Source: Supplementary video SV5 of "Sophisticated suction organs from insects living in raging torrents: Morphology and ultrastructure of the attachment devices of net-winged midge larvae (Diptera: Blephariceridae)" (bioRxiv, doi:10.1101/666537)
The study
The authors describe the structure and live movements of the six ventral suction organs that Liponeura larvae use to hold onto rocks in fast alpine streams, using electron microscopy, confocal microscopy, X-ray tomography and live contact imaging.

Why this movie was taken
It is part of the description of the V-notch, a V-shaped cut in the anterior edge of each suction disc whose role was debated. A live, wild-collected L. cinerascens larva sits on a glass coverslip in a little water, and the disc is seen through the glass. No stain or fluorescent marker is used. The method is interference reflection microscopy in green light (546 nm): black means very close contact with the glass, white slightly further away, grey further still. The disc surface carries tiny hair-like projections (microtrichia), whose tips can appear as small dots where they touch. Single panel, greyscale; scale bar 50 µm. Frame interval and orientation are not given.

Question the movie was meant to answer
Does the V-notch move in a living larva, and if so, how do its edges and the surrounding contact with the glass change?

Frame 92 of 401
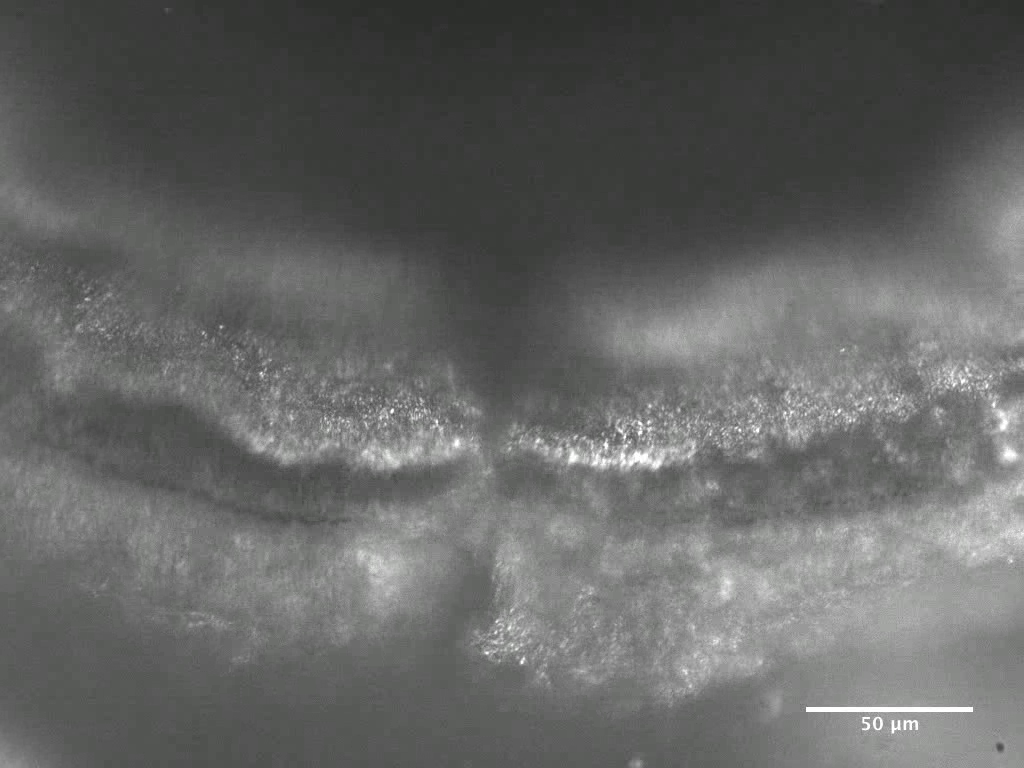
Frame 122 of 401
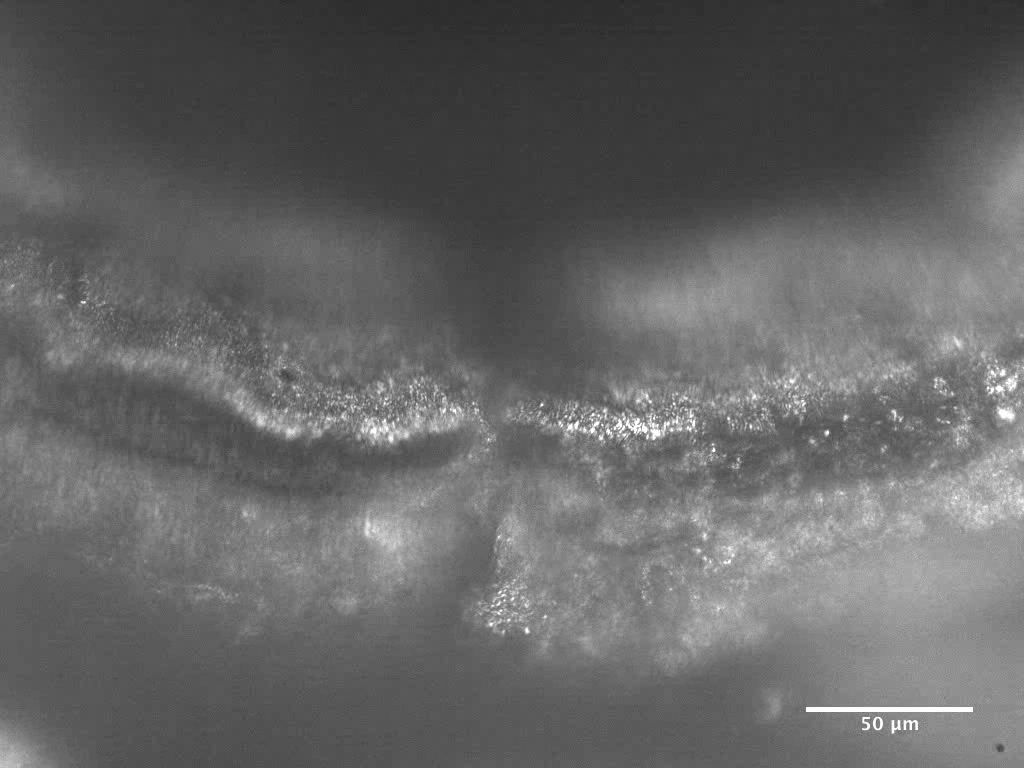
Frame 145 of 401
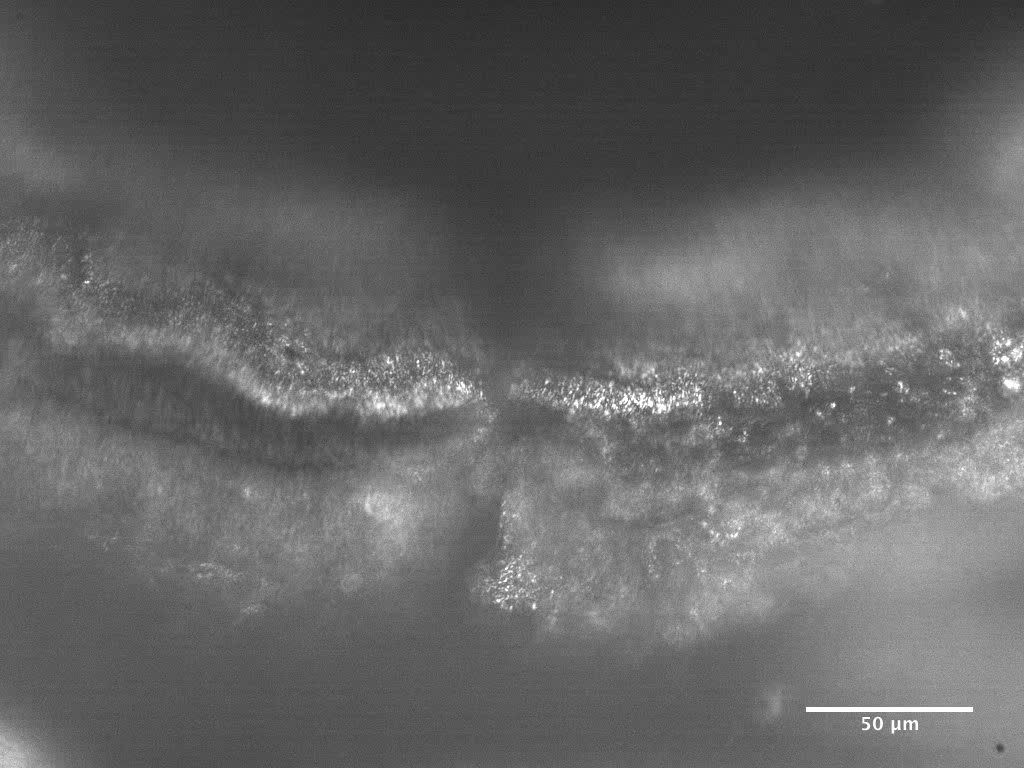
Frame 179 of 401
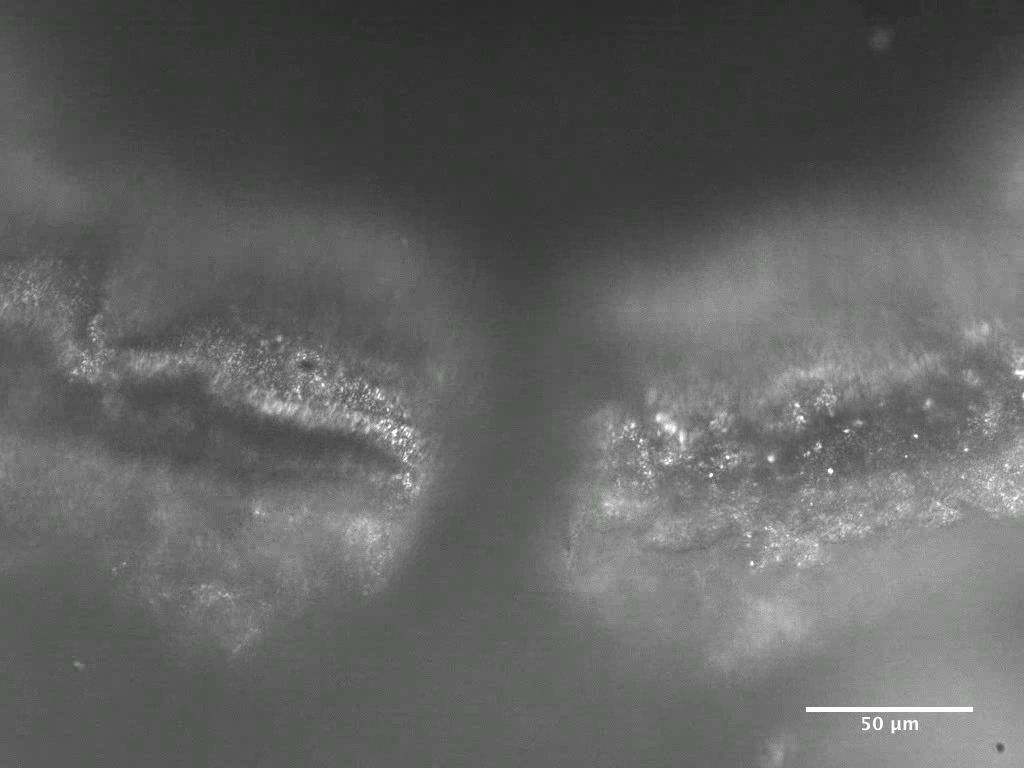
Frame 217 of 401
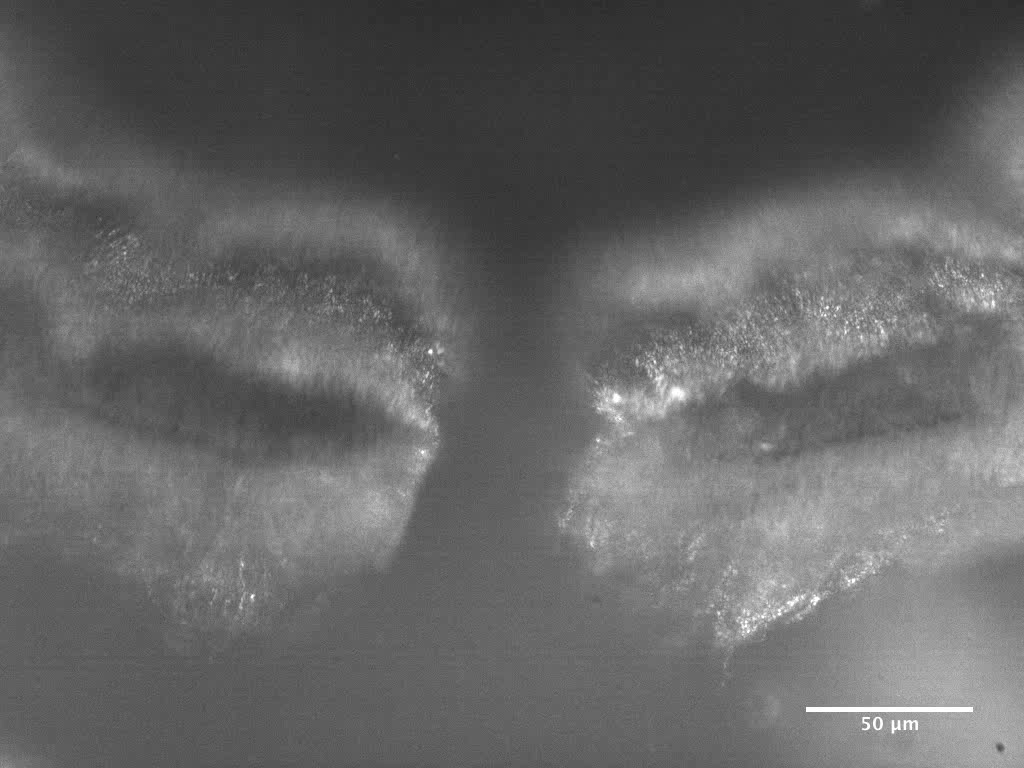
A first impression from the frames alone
The disc seems to lift well before the V-notch opens, and to partly resettle while it is still open. Seen: at about frames 93-110, with debris blur steady, sharp microtrichial tips shift rimward, the protruding fringe blurs and the scalloped margin inside it sharpens. This state largely persists (103-149) while the notch is still shut. Wide opening follows only at about 151-172. At about 190-200 tips on the brighter-fringed flank gather back into a continuous inner band with the gap still about 50 µm. Known: in related species the notch is described as opening for detachment and admitting water. Inference: if notch opening were the only way to break the seal, lifting should follow it. Here the order is lift, pull back, open, resettle. The notch may instead release residual suction, help re-seat the disc, or respond to contact already lost. The disc slid easily from the start, so suction may already have been weak.

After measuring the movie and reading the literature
Suction disc rises before its notch opens wide
In the one wide notch opening filmed, the front of a loosely held midge-larva suction disc rose off the glass, partly sank back, and only then was its V-shaped notch pulled wide open, although the notch had been twitching before the rise.

What could not be shown comes first. Loss of seal, inner pressure and contact of the rest of the rim are out of view; a search for dark contact dots failed to separate contact from focus. There is one wide opening, in one disc of one larva. None was seen in the four other movies opened. One of them, SV6, has a brief partial notch opening with no visible lift before it, which fits the accepted role of the notch.

What is seen is solid. A stationary speck keeps its blur through frames 61-151 yet responds to real refocusing. With focus fixed, the sharp band of microtrichial tips moves rimward by about 57 px (17 µm) between frames 88 and 106 on both flanks, in every one of six columns and nine threshold settings. The operator's own refocusing at 380-389, with the disc nearly still, gives the sign: the anterior edge rose. By how much is uncalibrated.

The rise did not simply persist. Much of it was undone by frames 124-136, and just right of the notch only 7 px remained before opening. The notch then opened from about frame 153-158 to 34-38 µm, not 50. A partial return at 186-204 is consistent on the right flank but weak or absent near the notch on the left. A field pan and later refocus prevent following reattachment.

The functional reading is weaker. The disc had slid about 16 µm before the rise, so it was not firmly held. The notch region also jittered about twice as much as control regions, or more, until the lift began, matching the twitching the authors report. Those small movements may have leaked the seal first; leakage was not measured. Tilt of a loose edge is as plausible as lift of the disc.

The source paper describes opening, breaking of the seal and then lifting, and plots only the opening: the '0 s' panel of Fig. 6a already shows the raised appearance. Figs 3, 4 and 8 add contact and anatomy but no sequence. The nearest follow-up says detachment is 'often preceded' by notch opening; ink enters a related sucker by its nick when it is about to detach.

Verdict: a confirmed order of movements in 1 of 1 wide openings, not found in what I read, best explained as a loose disc being raised and shifted. It does not overturn the detachment model.

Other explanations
(1) Focus change at 93-110: 0.05; speck constant. (2) Stage pan: cannot explain 93-148, speck still; contributes at 152-184. (3) Notch twitches before the lift had already leaked the seal, so notch opening came first: 0.45, compatible with the best explanation; jitter near the notch exceeds controls about twofold or more before the lift, and SV6 shows a small notch opening without lift; leakage itself not measured. (4) Tilt or bending of the edge rather than whole-disc lift: 0.4; shift differs between columns, 40-87 px. (5) Disc pressed towards the glass: 0.08; focus sweep gives the opposite sign. (6) Rim loses its seal first and the notch only follows: 0.2.

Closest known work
Nearest: 10.1101/666537 itself (opened), same movie: notch opens before detachment, plus twitching; left as new is the rise before wide opening, its partial reversal and the one-flank return with the notch open, in one event. PMC8565926 (opened by passages): Hapalothrix lugubris by IRM; detachment 'often preceded' by notch opening, so exceptions are allowed but not described; its Video 3 not seen. PMC7286893 (opened by passages): Blepharicera; ink enters by the nick when about to detach; no rim-height timing. PMC8942358 (abstract only): artificial microcups, release by seal breaking including rim buckling. Frutiger's work met only as cited.

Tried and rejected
Outer-fringe energy: edge finder fails at 97-110, not used. Skewness search for dark contact dots: did not separate contact from focus, so loss of contact was not shown. Patch-tracked opening: drifts, one track clipped. Slit-width jitter lacked a control and was replaced by a controlled one. SV2 blur at 151-406 looks like a focus sweep, not a lift. First script failed on import; frames 15-17 near-duplicates, outside the event. My earlier statement that other movies show no opening was too broad: SV6 has a brief partial one.

